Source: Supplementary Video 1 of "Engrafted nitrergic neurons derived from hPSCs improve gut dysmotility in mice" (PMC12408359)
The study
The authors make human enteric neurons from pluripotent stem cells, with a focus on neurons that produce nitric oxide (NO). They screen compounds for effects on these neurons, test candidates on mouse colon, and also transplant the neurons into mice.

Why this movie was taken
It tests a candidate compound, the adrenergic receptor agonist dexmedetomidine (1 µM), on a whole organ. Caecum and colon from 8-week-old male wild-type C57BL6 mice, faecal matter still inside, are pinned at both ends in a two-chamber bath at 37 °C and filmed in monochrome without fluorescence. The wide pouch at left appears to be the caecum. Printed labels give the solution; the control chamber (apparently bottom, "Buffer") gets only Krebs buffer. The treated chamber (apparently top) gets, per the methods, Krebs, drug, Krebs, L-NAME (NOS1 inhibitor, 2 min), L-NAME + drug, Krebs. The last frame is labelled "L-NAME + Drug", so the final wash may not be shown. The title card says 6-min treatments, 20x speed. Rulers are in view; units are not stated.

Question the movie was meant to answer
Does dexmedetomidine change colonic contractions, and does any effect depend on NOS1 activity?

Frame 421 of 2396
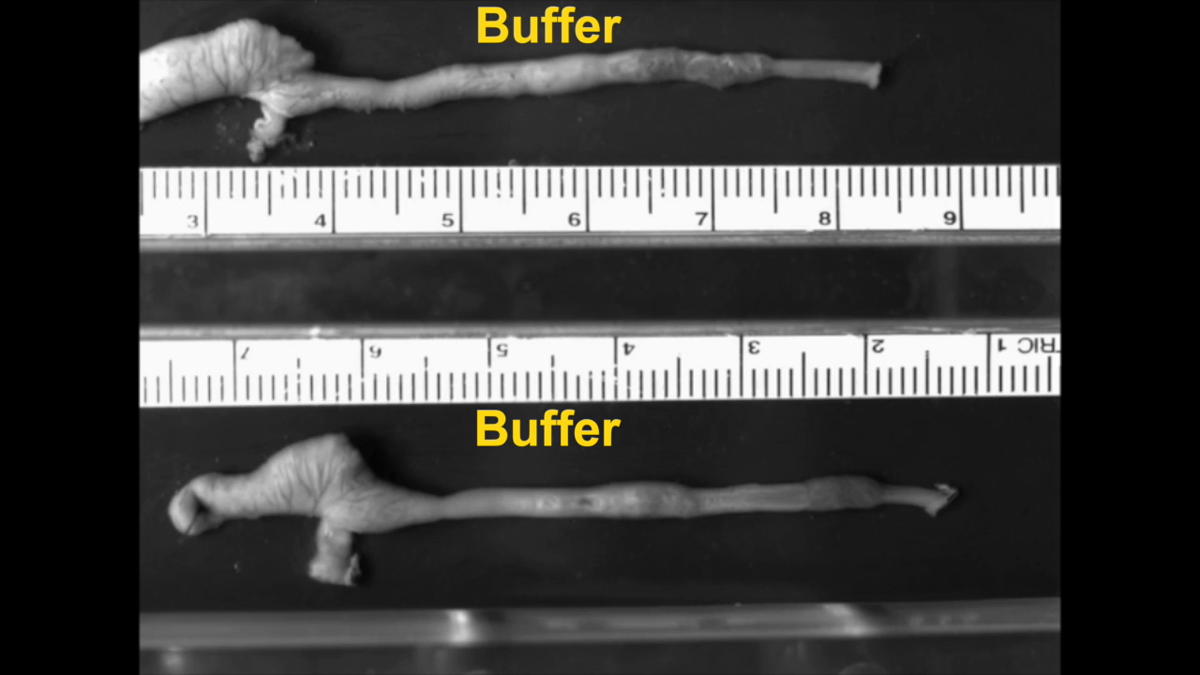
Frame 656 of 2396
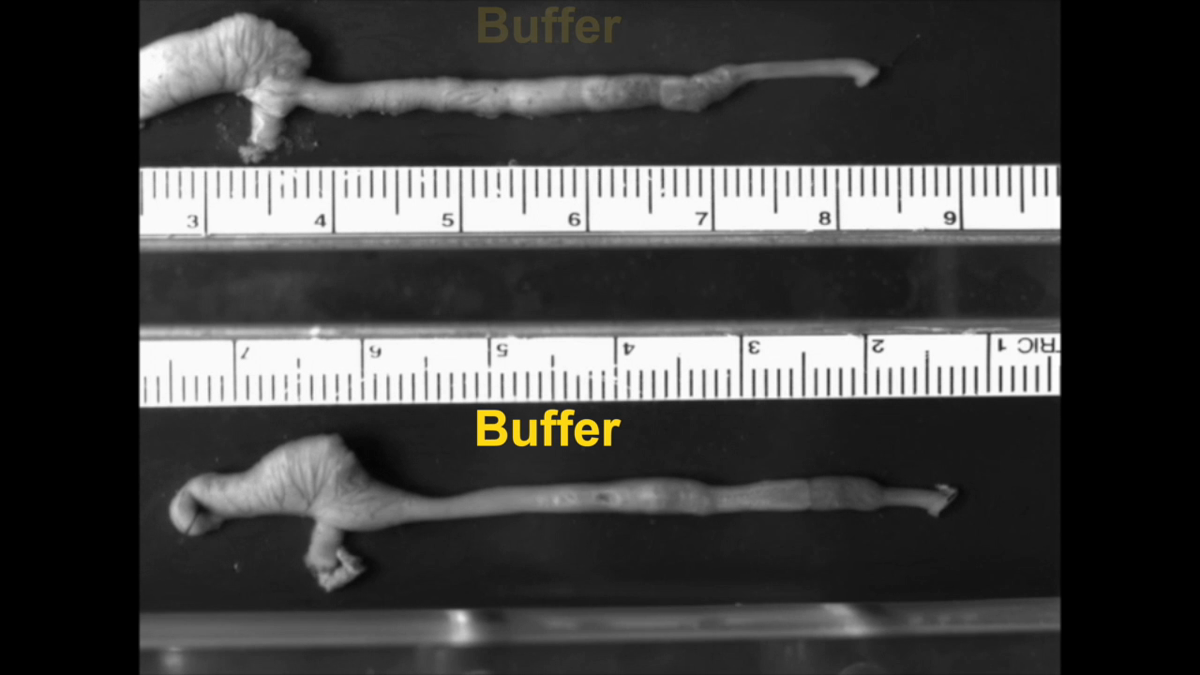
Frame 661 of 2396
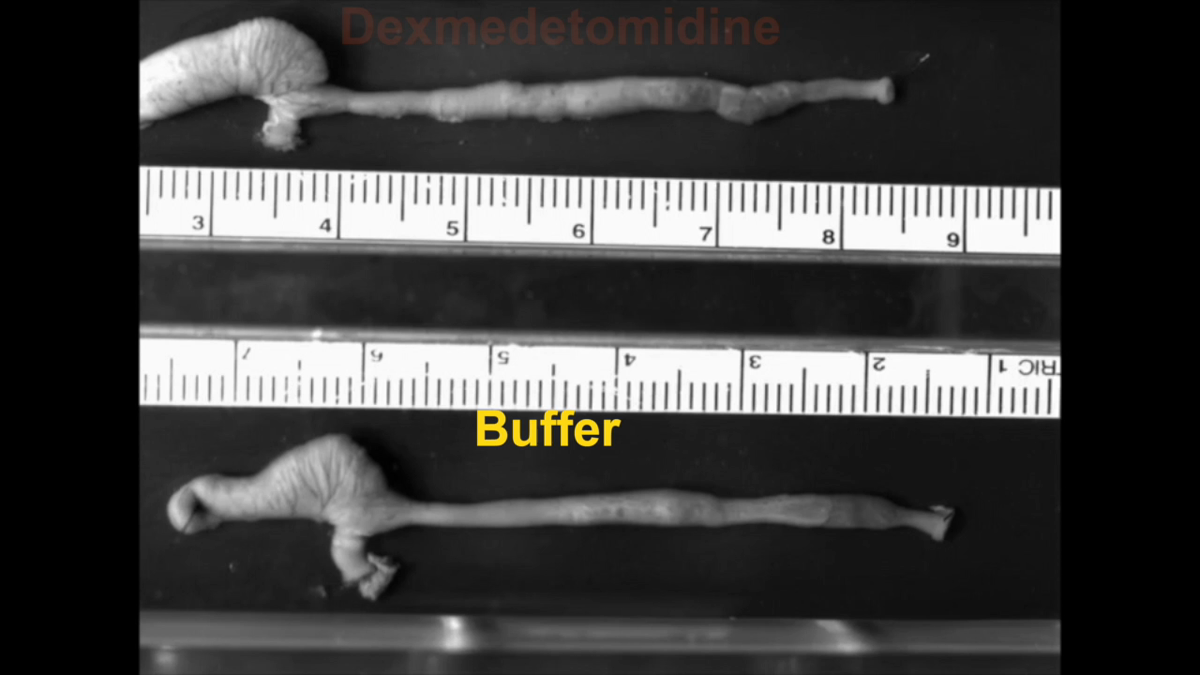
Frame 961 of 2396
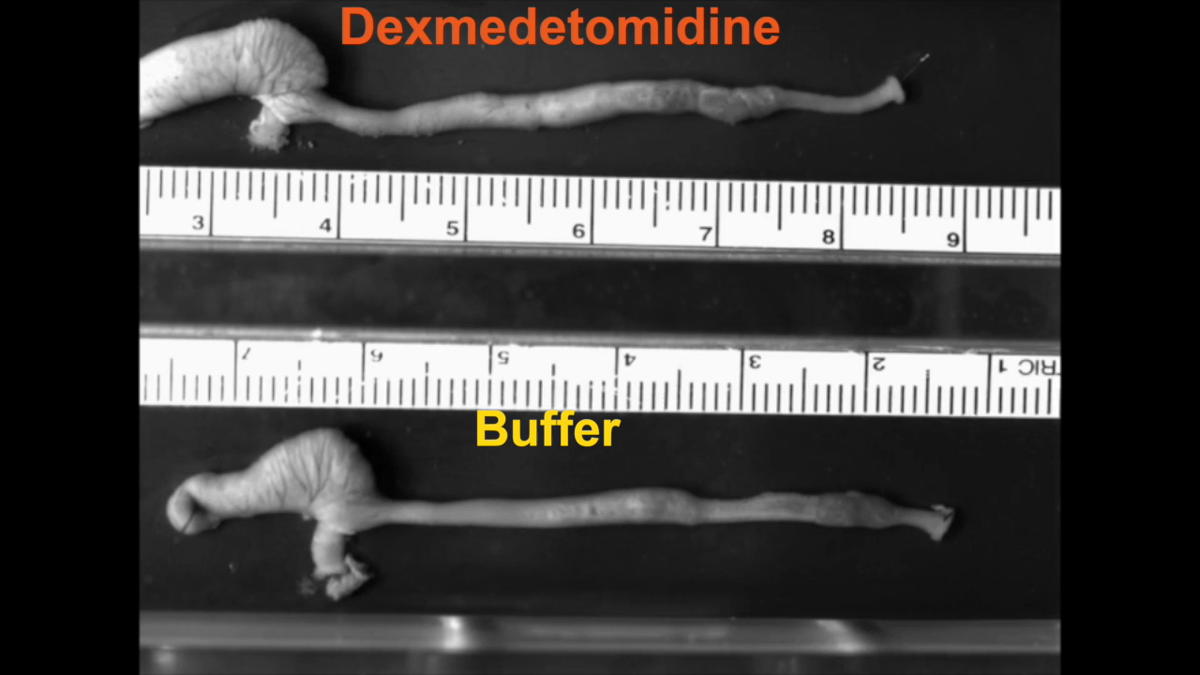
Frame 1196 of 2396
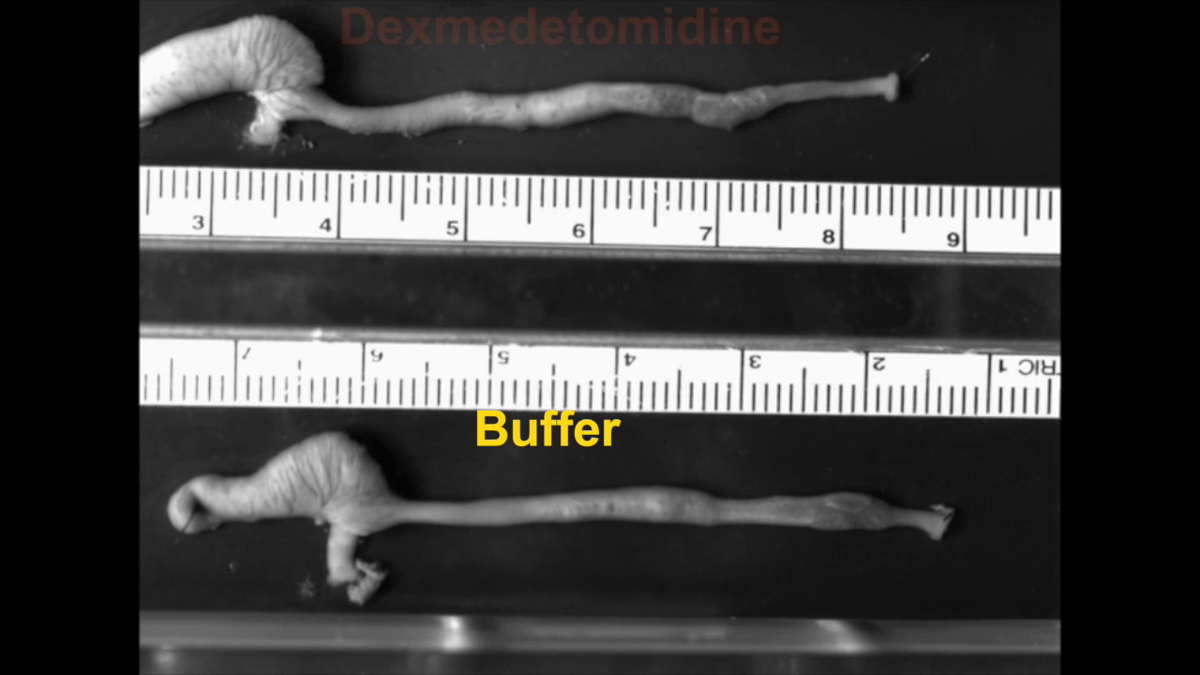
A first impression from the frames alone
The proximal bow may be an active one-sided bend that pulls the colon, not a passive buckle. Seen: in the deepest bows (frames 206, 685, 1643, 1736) the proximal segment curves to the same side, toward the ruler. The notes record the body moving toward the caecum at the same time, the anal segment stretching and thinning, and the free tip being drawn in by about 1 mm. Inference: the notes attribute this to longitudinal shortening of the body compressing a slack proximal wall. However, a body that shortens between two attachments should pull on both neighbours and straighten the proximal segment. Stretching of the anal segment says the distal wall is under tension. An asymmetric longitudinal contraction on one side of the proximal colon, for example stronger on one border, would curve that segment, shorten its end-to-end distance and drag everything distal toward the caecum. My rough geometric estimate from the bow in frame 1736 gives a chord loss of about 2-3 mm, similar to the measured retraction. That match alone does not separate active from passive bending. Active bending would put the motor of the cycle in the proximal colon and change what any drug effect means.

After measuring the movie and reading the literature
Colon is pulled by shortening more than bending
In this one isolated mouse colon the stretch just past the caecum shortens along its length whenever the rest of the colon slides towards the caecum, and its one-sided bow accounts for only about a fifth of that loss of length, though for most of it in the deepest bow.

Two things cannot be tested in this movie: whether the bend is active, and the order of events within 2.7 s. What follows is geometry, in one treated colon.

The reader saw the segment just past the caecum bow towards the ruler while the rest of the colon slides towards the caecum, and proposed that a one-sided bend does the pulling. The movement is real. Its side is constant: 361 frames towards the ruler, 26 away. In 43 fast retractions the anal segment lengthens in all 43 and the tip moves inward in 39, so the distal wall is pulled. Static references moved by at most 2 px.

Where is length lost? Not in the content-filled body, whose length does not vary with its position. It is lost in the proximal segment. The reader was right there, and right to doubt a passive buckle driven by the body.

But the segment mostly shortens rather than bends. In the 33 fast steps that could be measured its centreline falls in 32, by 13.7 px on average, while bending takes 3.7 px; bending exceeds half in 4. Over whole retractions the centreline falls in 20 of 20 measurable in shots 1-3 and 8 of 8 in shot 4. A synthetic tube of fixed length, bowed more deeply than the real one, gave a false shortening of at most 1.7 px, so this is not a tracing error. Both borders past the neck shorten in 33 of 33, although their ends are not material marks.

Several results count the other way. In the deepest bow, frame 1737, bending supplies 16.7 of 21.4 px. The share of bending rises from 0.11 in the first shot to 0.41 with L-NAME and drug, which cannot be assigned to drug, time or mounting. Shortening led the bend in 5 retractions of shots 1-3 with 3 ties and none reversed, but in shot 4 the bend led in 2 and tied in 2. So I do not claim that shortening generally leads. The bow under distal pull may include uneven active contraction; neck rotation or eccentric attachment could do the same.

The control colon agrees only partly: its body changes length as well.

The passages and figures read in the paper do not report this; its 'longitudinal contractile events' come from diameter maps. Axial movement and longitudinal-muscle activity in mouse colonic contractions are known (PMC11937701), as are border differences in the duodenum (PMC5900429). I score it as a new case of a known kind.

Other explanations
1. Active one-sided bend as main motor (the reader): about 8%. For: constant side (361 v 26 frames), bow under distal pull, bending dominant in 4 of 33 fast steps and in 3 of 7 in shot 4, bend first in 2 of 8 retractions there. Against: about 21% of chord loss over 33 steps, both borders shorten, 17 of 33 steps end almost straight. As a late minor contributor it is not excluded.

2. Passive buckle from body shortening (first notes): about 3%. Against: body length rises 3 px and the distal wall is pulled.

3. Anal segment elongating and pushing: about 4%. Against: tip moves inward in 39 of 43. In shot 4 the tip is fixed, so push and pull cannot be told apart.

4. Caecum pulling the junction: about 10% as main cause. For: in shots 1-3 the junction follows the body (slope 0.25-0.36). Against: -1.5±0.7 px in fast steps.

5. For the bow itself: uneven active contraction, or shortening of an eccentrically attached tube with neck rotation. Not separable here.

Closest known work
Nearest: PMC11937701 (opened at passages). Ex vivo mouse colon, middle part opened and imaged: neurogenic contractions begin, in some videos, with a small movement tied to longitudinal-muscle calcium, then a local circular contraction; propagating contractions start proximally. Same: axial displacement and proximal origin. Differs: opened middle colon, no length budget of the whole organ, no bow.

PMC5900429 (opened at passages): review; longitudinal shortening accompanies or precedes circular contraction, and mesenteric and ab-mesenteric longitudinal contractions of the duodenum have been compared and differ at sites. Differs: not a colon bow.

PMC8355373 (opened at keyword passages): contractions start in proximal mouse colon and travel aborally. PMC7040375: no match for longitudinal, shorten or bend. PMC11390470: nothing on shortening or bending in the passages returned.

Left as new: only the length budget (about four fifths shortening, one fifth bend) and the constant bow side, in one colon.

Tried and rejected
Body shortening as motor: body length is uncorrelated with position. Bow flipping side: appeared in the first, truncated measure only. Corner-cutting as the source of the shortening: rejected by the synthetic tube (at most 1.7 px). Lag analysis: peak at 0, uninformative on order. M1 tracking was unreliable in shots 2 and 3 and filtered. Frame 2029 tracking jump (-37 px) discarded. Drug effect not tested: one colon, remounted or reframed between shots, so the rise in bending share (0.11 to 0.41) cannot be assigned to time, mounting or drug.

